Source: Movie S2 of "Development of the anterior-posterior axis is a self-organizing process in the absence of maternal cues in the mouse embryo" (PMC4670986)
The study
The authors culture mouse embryos outside the mother and film them, to test two competing ideas about the anterior-posterior axis: that the embryo sets it up by itself, or that it needs mechanical forces from maternal tissues around implantation. They follow the distal visceral endoderm (DVE), a signalling centre associated with the distal tip of the early post-implantation embryo.

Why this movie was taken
It follows one live embryo in vitro from the blastocyst stage, through the period when it would normally implant. Embryos in this experiment were recovered before implantation, at E3.5, and cultured on plastic. The embryo carries Cer1-GFP, a reporter of DVE cells (green), shown over the grey transmitted-light image. There is a single panel. A scale bar (lower left) and a clock (lower right) are printed but too small to read reliably; the frame interval is not stated.

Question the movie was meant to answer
Does Cer1-GFP signal appear in an embryo cultured without the mother, and if so when, where, and does its position change as the embryo changes shape?

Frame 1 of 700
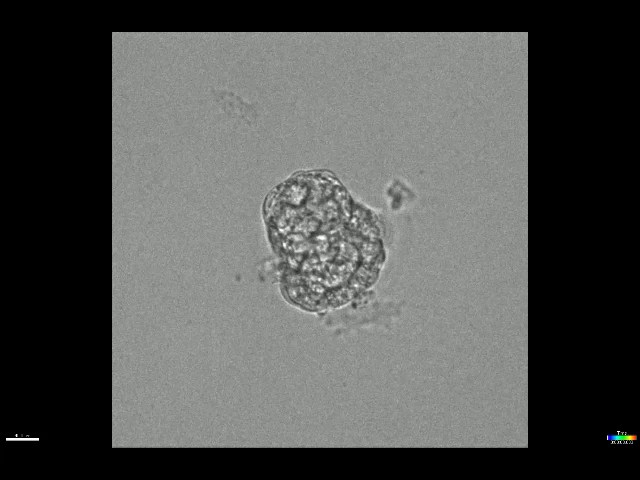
This is a mouse blastocyst growing without a uterus. It is built from three lineages: trophectoderm, an outer epithelium that pumps fluid to make the cavity and later invades the uterus; epiblast, which forms the fetus; and primitive endoderm, which gives rise to the visceral endoderm wrapping the epiblast. In normal development the epiblast and extraembryonic ectoderm lengthen into an egg cylinder after implantation, and visceral endoderm cells at its distal tip become the DVE. These cells secrete Cer1 and Lefty1, which antagonise Nodal (Cer1 can also block BMP and Wnt), and cells of this signalling population move to one side, marking the future anterior. The experiment asks whether the embryo can make and position these cells with no uterine wall squeezing it; Cer1-GFP reports when the gene is switched on.

At the start the embryo is a compact, lobed mass of cells bounded by a thin, smooth outer layer, probably trophectoderm. No thick zona pellucida surrounds it, and no large open cavity is evident, so the blastocoel has probably collapsed, as cultured blastocysts often do, although cells lying over one another could hide a small one. I cannot assign the inner lineages here. No Cer1-GFP is detectable, so any DVE-like programme is either off or below detection, and no axis is apparent yet.

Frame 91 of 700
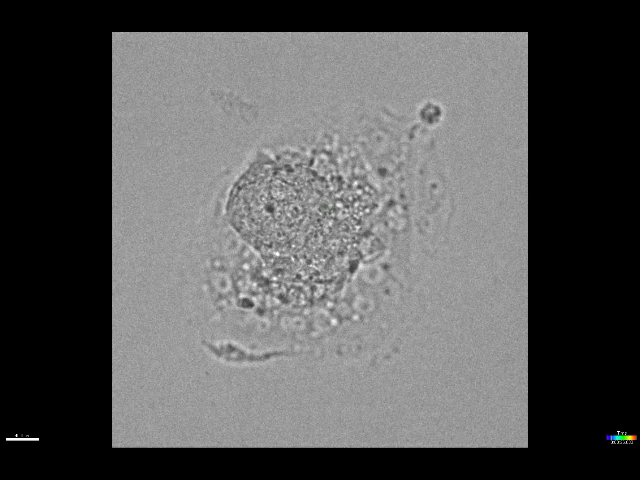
The embryo is attaching to the plastic, and its outer cells are spreading in an outgrowth that stands in for implantation. The lobes first draw together into a rounder mass; then a thin margin creeps out, earliest on one flank, and later flat, vesicle-rich cells extend around most of the embryo. These are probably trophectoderm cells becoming invasive trophoblast, which in other blastocyst cultures become giant cells, using integrins and actin-driven lamellae to grip the substrate. Loose material beside the embryo is displaced outward as the sheet advances.

A compact, finely granular mass with a sharp border remains on one side, probably containing the inner cell mass derivatives, though transmitted light cannot separate epiblast from primitive endoderm. The spindle-shaped body at the outgrowth's edge may be a migrating cell or a folded margin. No egg-cylinder-like elongation or clear Cer1-GFP is visible, so attachment and spreading begin before detectable reporter expression.

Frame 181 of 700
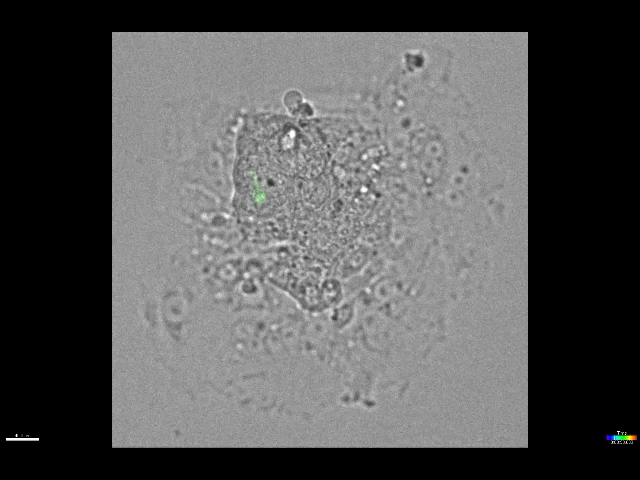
The embryo has switched on Cer1-GFP without a uterus, in one cell or a tight cluster. The signal starts faint just inside one flank of the compact mass, brightens into a rounded patch, then dims and draws out with a thin extension. It stays beside the same dark granule, so this is shape change, perhaps protrusion or division, rather than clear migration. The cell is probably visceral endoderm or its precursor. Elsewhere, Nodal signalling helps activate Cer1, and some primitive endoderm expresses it before implantation, so onset alone does not prove a DVE.

The inner mass enlarges and shows a rounded core beneath a thinner outer layer, possibly epiblast under visceral endoderm, but no egg cylinder is evident. Rounded cells at its border may be dying or extruded.

Trophoblast spreads much farther; many rings I called vesicles are probably large nuclei with nucleoli. The spindle body disappears as the sheet passes it, favouring a folded margin.

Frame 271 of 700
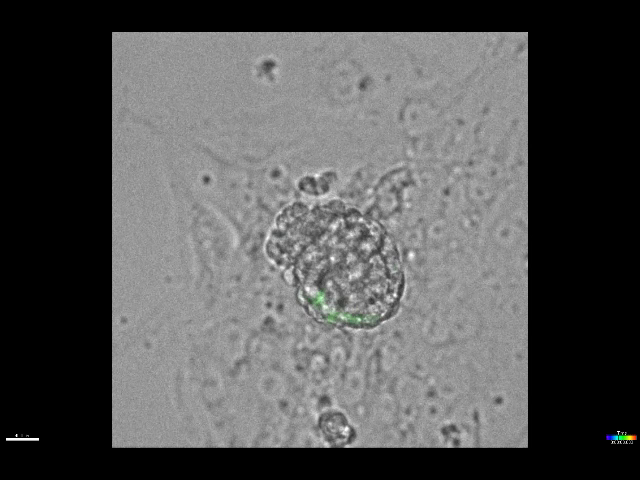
The embryo changes from a flattened mass into a compact, two-layered body, and Cer1-GFP settles in the outer layer at one end. The first signal stays bright at the start, falls below detection in a single recorded image as the tissue around it changes shape, and is back in the next one at the nearby border of the mass. A brief loss of focus explains this better than Cer1 shutdown, so the early cells may contribute to the later signal, although I cannot trace them.

The mass then appears as a thick, sharply bounded body with a dense core, probably epiblast, under an outer layer, probably visceral endoderm. The whole field shifts at that moment, so recording was probably interrupted and the speed of rounding is unknown. Proliferation and contraction could both contribute. A lobed cell cluster lies on the side away from the signal, but no egg-cylinder shape is established.

Reporter signal grows from one patch to about three, then a flattened arc, suggesting that more cells express Cer1 and spread within the epithelium. One regional patch in the outer layer fits an early DVE forming without uterine squeezing. The signal's centre shifts along the border, but the body also turns, so directed migration is unproven.

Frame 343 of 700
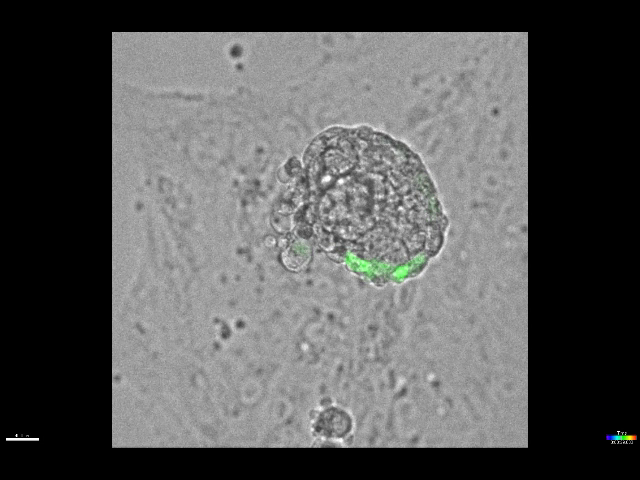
The embryo is strengthening and consolidating its Cer1-expressing domain while it grows. Reporter signal first breaks into patches along one flank of the outer layer, then roughly doubles between two successive images near the middle of the interval and joins into a continuous arc, probably several visceral endoderm cells. GFP accumulation and recruitment of new expressing cells could both contribute, but so sudden a rise probably also reflects the cells tilting into focus. A much weaker patch recurs on the opposite flank, so expression is concentrated but not exclusive.

The arc shifts along the embryo's border, but the rounded cells on the neighbouring side turn in the same direction; rotation therefore explains much of this movement, and migration remains unproven.

The body's outline enlarges by about a third, probably through proliferation, and inner boundaries outline a rounded compartment, perhaps epiblast. It broadens more than it lengthens, so no egg cylinder is established and the arc's distal identity is tentative. The lobed cluster beside it loosens into rounded cells, more likely extruded or dying than extraembryonic tissue; one is faintly GFP-positive, though autofluorescence is possible.

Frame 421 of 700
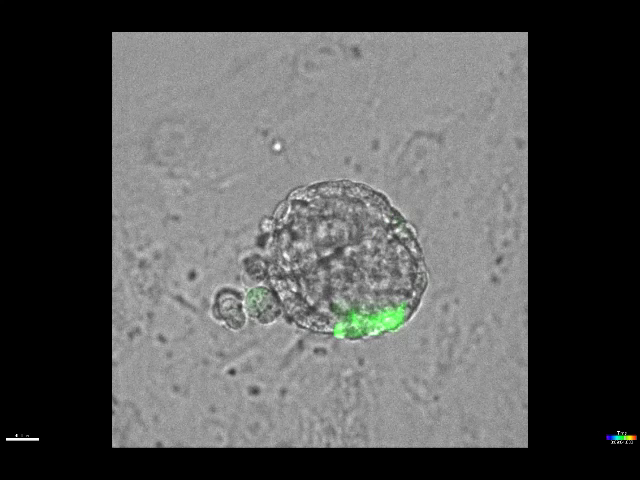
The Cer1-expressing cells now act as one compact, thickened patch of epithelium. The ragged arc of reporter tightens into a continuous block with an abrupt edge, slightly shorter along the border but deeper. Probably these visceral endoderm cells pack together and become taller, as DVE cells do in normal embryos [PMC4216468], although a tilt of the embryo could add depth, especially at the end, when signal overlies the inner mass and the whole field shifts as if recording had been interrupted. Expression stays strongly regional: the other flank keeps only a faint, intermittent patch.

The tissue also becomes more clearly layered. A thin outer epithelium, probably visceral endoderm, separates visibly from a dense inner mass whose lineages cannot yet be told apart. A dark oblique cleft appears inside it in the last image; a tissue boundary or an early cavity could produce it.

The embryo shifts over the trophoblast and rounds up, with little net growth or elongation. The patch travels with it, so migration is still not shown. The rounded cells at its side regroup and partly pull away, fitting extrusion.

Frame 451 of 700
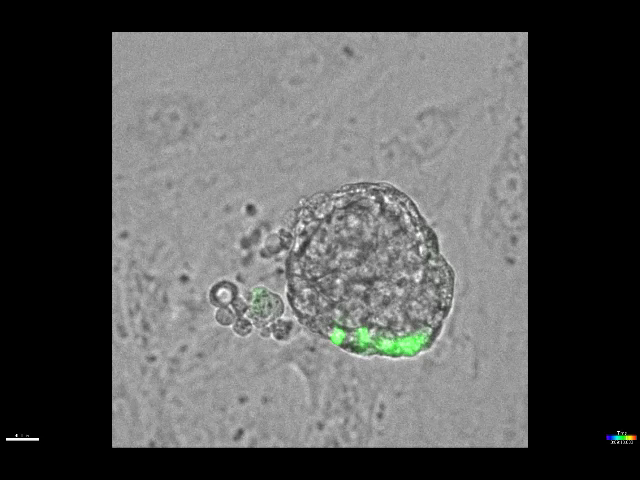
The Cer1-expressing cells are loosening from their compact patch and spreading along the embryo's border. The block first flattens into a longer, shallower band; then a small bright unit, probably one cell, separates at the end nearest the rounded cells, and a second patch partly parts from the main group. The gaps persist, and whole-embryo rotation alone would not open them, so neighbours are probably rearranging within the visceral endoderm. This is better evidence for movement within the tissue than before, but stretching, reporter loss in intervening cells or tilt remain possible, and most of the group stays put. Unlabelled tissue lies outside the separated cells, so they may be intercalating or partly covered.

The embryo grows modestly and becomes less round, broadening toward the Cer1-expressing side, without forming a clear cylinder. The oblique cleft fades, but a fine dark line returns across part of the inner mass at a similar level near the end. That fits a boundary between two tissues better than an early cavity. A narrow gap opens between the embryo and the main rounded cells, consistent with extrusion.

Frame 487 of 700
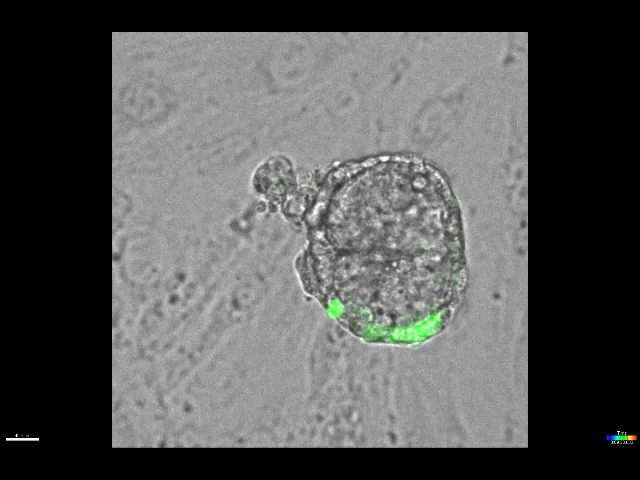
The embryo now resolves into two stacked inner compartments inside a continuous outer layer, the layout of a short egg cylinder. Opposing indentations and a transverse boundary become clear early in the interval, and the boundary persists with little change in the embryo's length. The half bearing the reporter is probably epiblast and the other extraembryonic ectoderm. Its fairly abrupt sharpening suggests that turning into side view contributed.

The Cer1-expressing cells cap the end away from the boundary, strengthening their distal, DVE-like identity. One bright cell sits progressively farther up the flank, while the cells between it and the main group dim. This fits movement within the visceral endoderm, but rotation, stretching and reporter loss could add to the gap; most of the group remains at the tip, and weak signal appears on the opposite flank.

The rounded cells slide up the side and regroup against the presumed extraembryonic half.

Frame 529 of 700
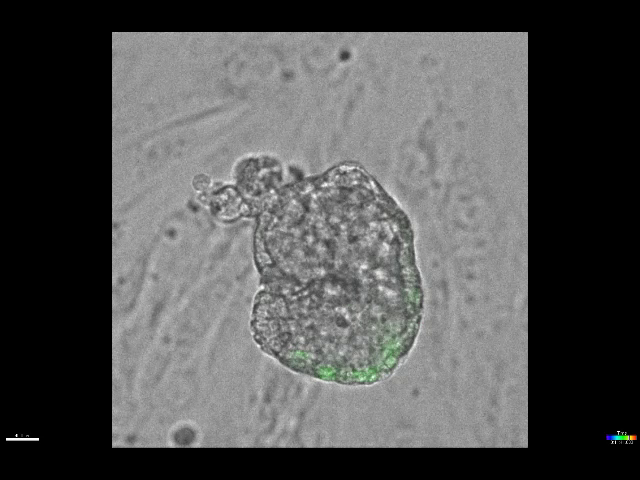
The Cer1-expressing domain is becoming lopsided, extending up one flank of the visceral endoderm while fading on the other. The isolated bright cell stops gaining distance, sits closer to the main group and dims, so it was not leading a sustained migration as I had suggested. On the opposite flank the arc's edge reaches higher, and a separate weak patch brightens into a short row of cells near the boundary between the compartments. Movement from the tip could contribute, but no cell is seen crossing the gap, so local Cer1 activation is at least as likely.

The body lengthens modestly and the transverse boundary persists through most of the interval, supporting an epiblast–extraembryonic layout that is more than a passing view.

At the end, reporter dims throughout the domain as the embryo abruptly shifts and its layers blur. A focus or recording change probably contributes, so this is not evidence for Cer1 shutdown. Weak signal still spans the tip and flank.

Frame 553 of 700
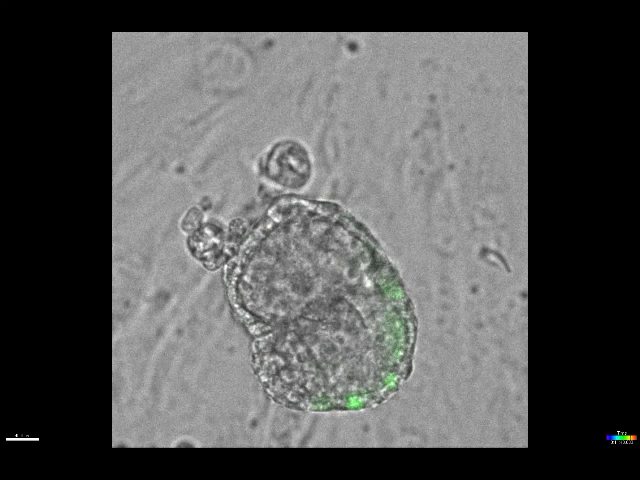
The Cer1 reporter changes from a bright distal cap into a band running from the tip up one flank of the visceral endoderm, giving the embryo a more asymmetric signalling layer. Reporter first rebounds strongly, confirming that the last dimming was not Cer1 shutdown. The bright block on the tip's flankward side then gives way to a broad, softer band that nearly bridges the gap to the flank patch, while smaller bright cells remain at the tip.

This could be cells leaving the tip and spreading proximally, as DVE cells do in normal embryos. Two features weaken that reading: reporter in view falls by about half as the band forms, and the band is blurred, as expected if bright cells turned out of focus while others turned partly into view. The whole embryo also tilts, carrying the flank upward and the opposite indentation downward. Movement, new Cer1 expression and a changed viewing angle therefore all remain possible, and the distal tip is not emptied of positive cells.

A sharper curved boundary now caps the presumed epiblast, supporting the two-compartment layout. The rounded cells split apart, and one cluster is nearly detached.

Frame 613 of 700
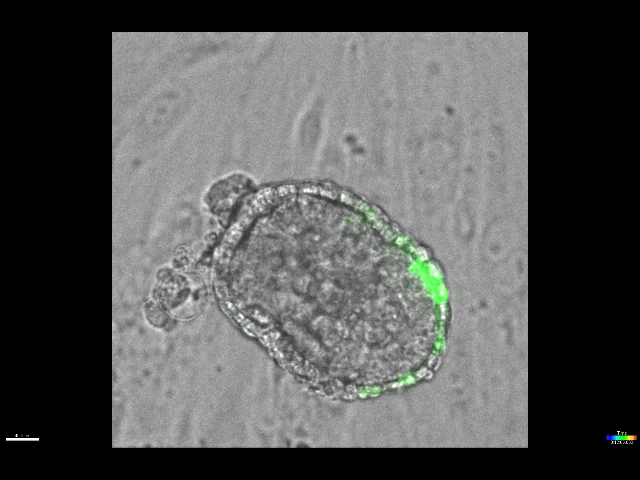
The strongest Cer1-expressing cells now form a compact block on one flank of the visceral endoderm, while the distal tip keeps only a few separate positive cells. The soft band sharpens rather abruptly into this block about midway, as the embryo turns, so much of the brightening probably comes from cells entering focus; new GFP may add to it. The block then persists and thickens slightly, near the flank end of the compartment boundary, while a weaker trail toward the presumed extraembryonic half breaks into scattered cells.

This one-sided pattern is what proximal DVE movement would produce, and it is more convincing than the earlier blurred band. Rotation carries the whole layer, however, and no cell can be traced from tip to flank, so local Cer1 activation remains possible.

At the end, the opposite indentation smooths out and the transverse boundary disappears. Rolling of the embryo probably explains this better than rapid merging of two tissues, but it leaves the two-compartment layout less certain. The outer epithelium, in contrast, remains continuous and resolves into neat, roughly cuboidal cells.

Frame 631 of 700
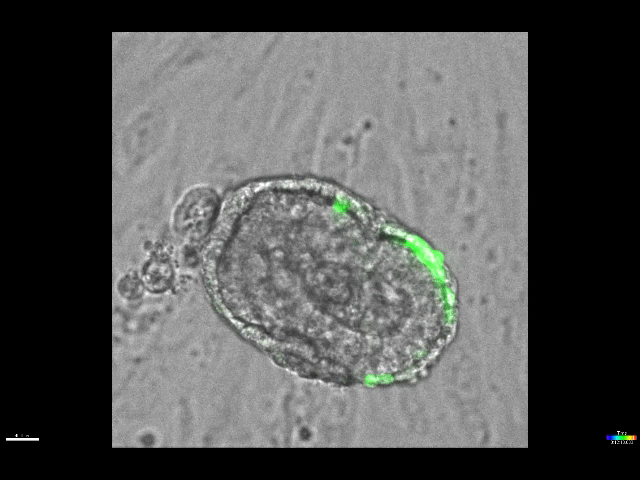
The Cer1-expressing cells keep their place on one flank of the visceral endoderm but spread from a thick block into a longer, thinner arc. The block first smooths, then extends toward the tip as thin neighbours brighten, and finally lengthens proximally. The cells are probably flattening and sliding past one another, although tilt and new GFP could contribute.

At the end, the epithelium folds inward at the arc's proximal edge. This notch revives the two-compartment layout I had begun to doubt, and it puts the strongest Cer1 cells beside the presumed epiblast–extraembryonic boundary, where migrating DVE cells stop in normal embryos. Beyond it, the scattered trail fades, leaving one compact patch on the layer's inner side, perhaps a cell partly out of focus. A positive cell or pair remains on the far side of the tip, so the domain has not shifted as a whole.

Curved contours inside the presumed epiblast could mark cells organising around a small lumen, but no open cavity is clear.

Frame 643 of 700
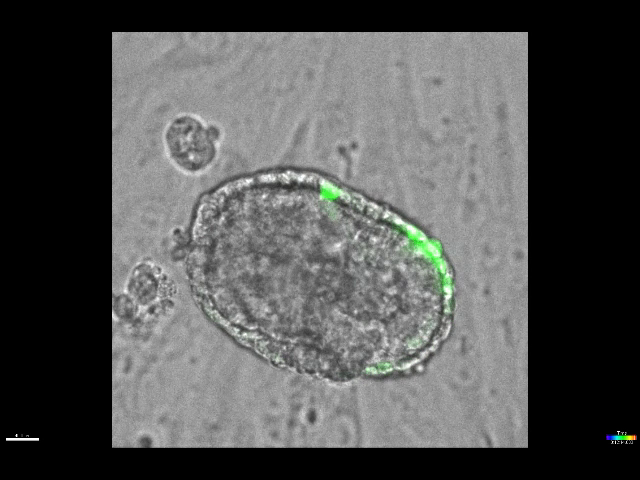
The Cer1-expressing cells hold their place on one flank of the visceral endoderm while the embryo becomes a smoother, slightly longer ellipsoid. The main arc persists but thins and dims at its proximal end, and the far-side cell or pair fades late. Because inner contours blur at the same time, a change of tilt or focus explains this at least as well as Cer1 shutdown.

The isolated proximal patch brightens into a compact wedge reaching into the outer epithelium, so it is probably a visceral endoderm cell coming into focus, perhaps gaining GFP. Its distance from the arc widens by about a tenth while the embryo lengthens by only a few percent, so tissue stretching alone does not account for it. Proximal movement could contribute, but so could the wedge's change from a deep, blurred patch to a sharp one and the fading of the arc's nearer end.

The notch I used to place the compartment boundary smooths out, so that positioning is weaker than I suggested. The curved inner contours also fail to persist, giving no support for a lumen. The largest rounded cell or cluster finally detaches and drifts off quickly, fitting shed material.

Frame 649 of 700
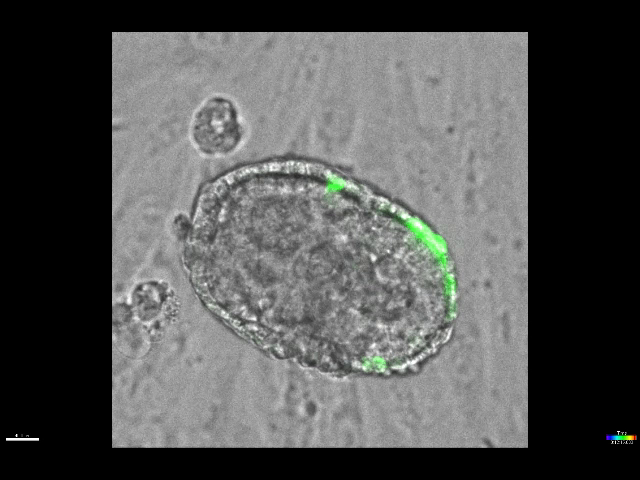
The Cer1-expressing cells keep their one-sided arrangement, with little net movement within the visceral endoderm. The main arc stays on the same flank, its strongest part smoothing from bumpy cells into a more even block, while its thin distal end continues toward the tip. The isolated proximal wedge shrinks and no longer draws away from the arc, so the slight widening I noted does not continue and gives no support for active migration. On the far side, the weak patch becomes compact and brighter, so its earlier fading was probably tilt or focus rather than Cer1 shutdown.

The proximal outer epithelium now shows closely packed, upright cells above a clear dark interface with the inner tissue. Faint rounded contours reappear inside, but they shift with the view and establish neither a lumen nor a compartment boundary.

Among the shed cells, a pale, balloon-like bleb appears on the remaining cluster, consistent with dying cells losing control of their membrane and volume.

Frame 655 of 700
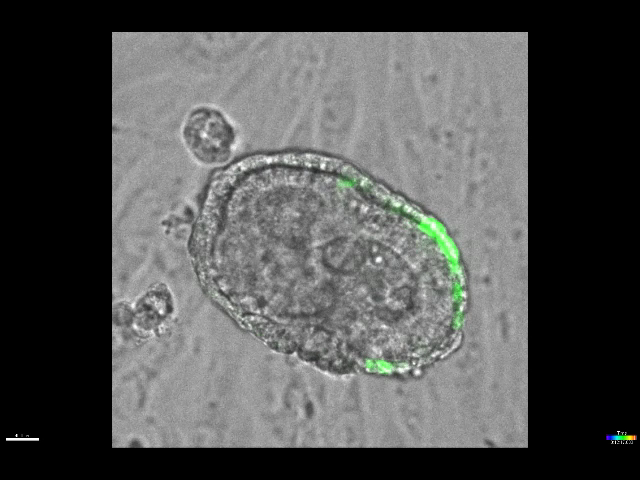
The embryo keeps its one-sided Cer1 pattern, and the tissue inside the visceral endoderm looks more organised. A sharply outlined rounded compartment, continuous with a curved contour reaching toward the tip, now sits near the embryo's middle and encloses a bright granule. It could be a narrow lumen in the epiblast, perhaps holding shed cells or debris, since epiblast normally polarises into a rosette and hollows out at this stage. The faint contours I discounted earlier lie in a similar place, so they may have been real structure, but a slight focus change probably sharpened them and no clear fluid space is visible.

The main Cer1-GFP arc stays bright on the same flank. The proximal wedge dims and shrinks, while weak signal persists in the epithelium between it and the arc; the far-side patch lengthens into about two cells. None of this shows directed migration. The outer layer bulges and notches near that far-side patch, perhaps local folding. The balloon-like bleb on the shed cells is no longer visible; it may have burst, detached or left the plane of view.

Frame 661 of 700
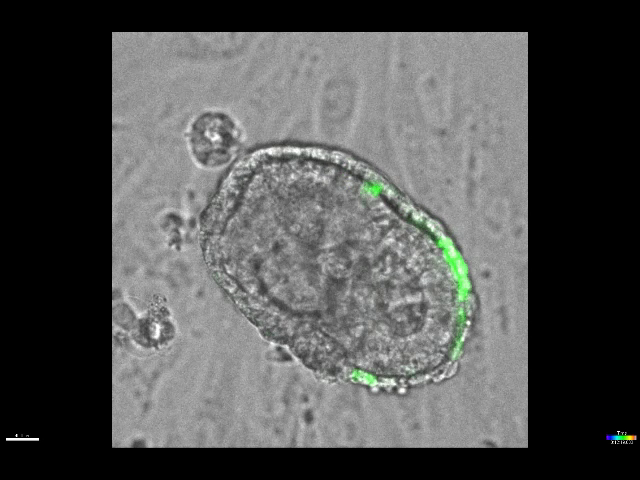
The Cer1-expressing cells keep their one-sided arrangement while the whole embryo turns. The main arc, proximal wedge and far-side patch all shift around with the body, and the spacing between wedge and arc hardly changes, so rotation explains the movement without migration through the visceral endoderm. The wedge becomes compact and brighter again, so its earlier dimming was probably tilt or focus rather than Cer1 loss. The arc's thin distal end now reads as a more continuous strip toward the tip.

The rounded central compartment I suggested might be a lumen does not persist. A different contour with a slit-like bright centre appears nearer the tip, so cavity formation in the epiblast remains unproven. Dark curved borders again outline a proximal inner mass, modestly supporting separate extraembryonic and epiblast compartments, and faint upright striations beneath the flank epithelium could be elongated epiblast cells. The far-side bulges flatten, so the local folding I proposed was probably a feature of the view.

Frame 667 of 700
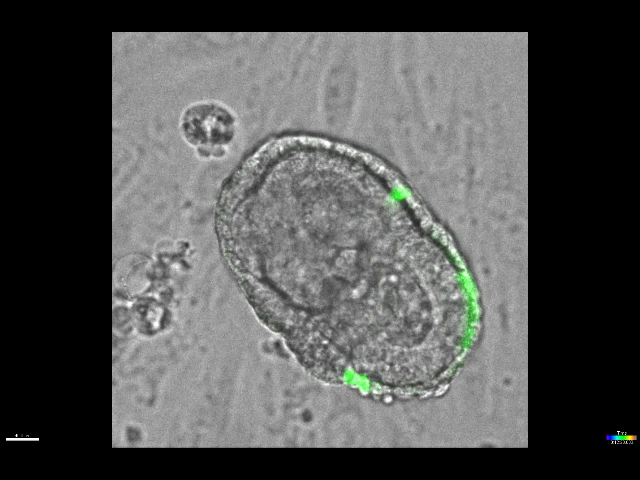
The Cer1-expressing cells stay on the same flank while the embryo turns further, so most of the reporter's shift is carried by the whole body. The main arc becomes dimmer and more even, and its thin strip toward the tip fades, while the far-side patch brightens. The gap between arc and proximal wedge widens slightly because the arc's bright part now lies a little more distally, giving no support for proximal migration. A changed optical plane explains these opposite changes better than coordinated Cer1 regulation. The wedge now spans the outer epithelium, strengthening its identity as a visceral endoderm cell.

Near the tip, an oval contour around a granular core replaces the slit in much the same place, with a paler layer between it and the visceral endoderm. This layer is probably epiblast epithelium, perhaps around a narrow, debris-filled lumen, but no clear fluid space is visible. The proximal mass keeps its dark border, supporting two compartments.

A balloon-like bleb is visible again on the shed cells, so the earlier one may only have left view.

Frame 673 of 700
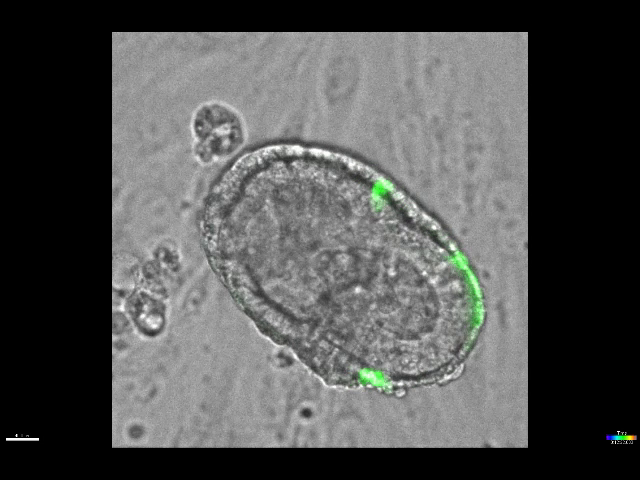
The Cer1-expressing cells hold their places in the visceral endoderm while the embryo turns again. The main arc, the proximal wedge and the far-side patch all swing the same way around the body, and their spacing hardly changes, so this is close to rigid rotation. The slight widening between wedge and arc does not continue, so there is no sign of migration here.

The wedge's inner tail brightens and reaches across the dark interface into the inner tissue. It could be a cell process or an ingressing cell, but an oblique or out-of-focus visceral endoderm cell is more likely.

The oval contour near the tip persists through the turn, and its curved distal edge reads more clearly against a paler, faintly striated layer beneath the visceral endoderm. This strengthens the reading of an epiblast epithelium around a core, perhaps a narrow lumen, though no clear fluid space is visible. The far-side proximal epithelium shows tall, upright cells, while the dark border of the proximal mass still supports two compartments.

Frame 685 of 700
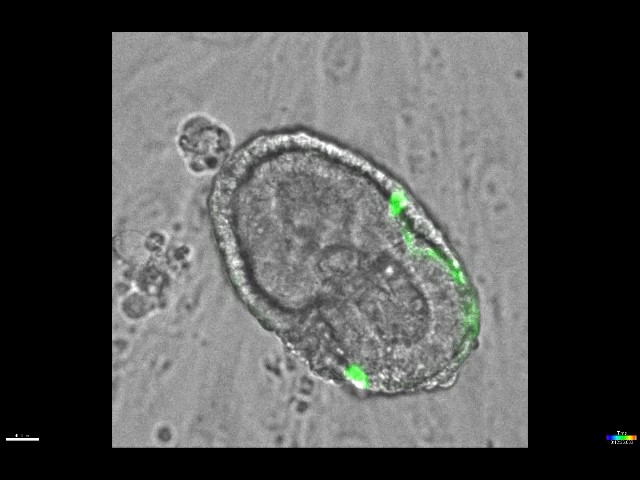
The Cer1-expressing domain now reads as one band up the flank, because a thin positive strand links the proximal wedge to the main arc. It appears first as a faint trail and then sharpens, running beneath the unlabelled outer epithelium and dipping inward where the two compartments meet. It could be flattened visceral endoderm cells lining a furrow or basal processes reaching between cells, as migrating DVE cells can extend. The wedge and arc hardly change their spacing, so a newly focused structure is likelier than cells newly crossing the gap. The wedge's inner tail, which I read as an oblique cell, may belong to this strand.

The proximal mass gains a smooth dark border that curves in toward the same boundary from the far side. This is stronger support for extraembryonic ectoderm stacked on epiblast, with the Cer1 band reaching their junction. The arc dims and turns patchy, probably through tilt. The epiblast's oval core persists, still without clear fluid.

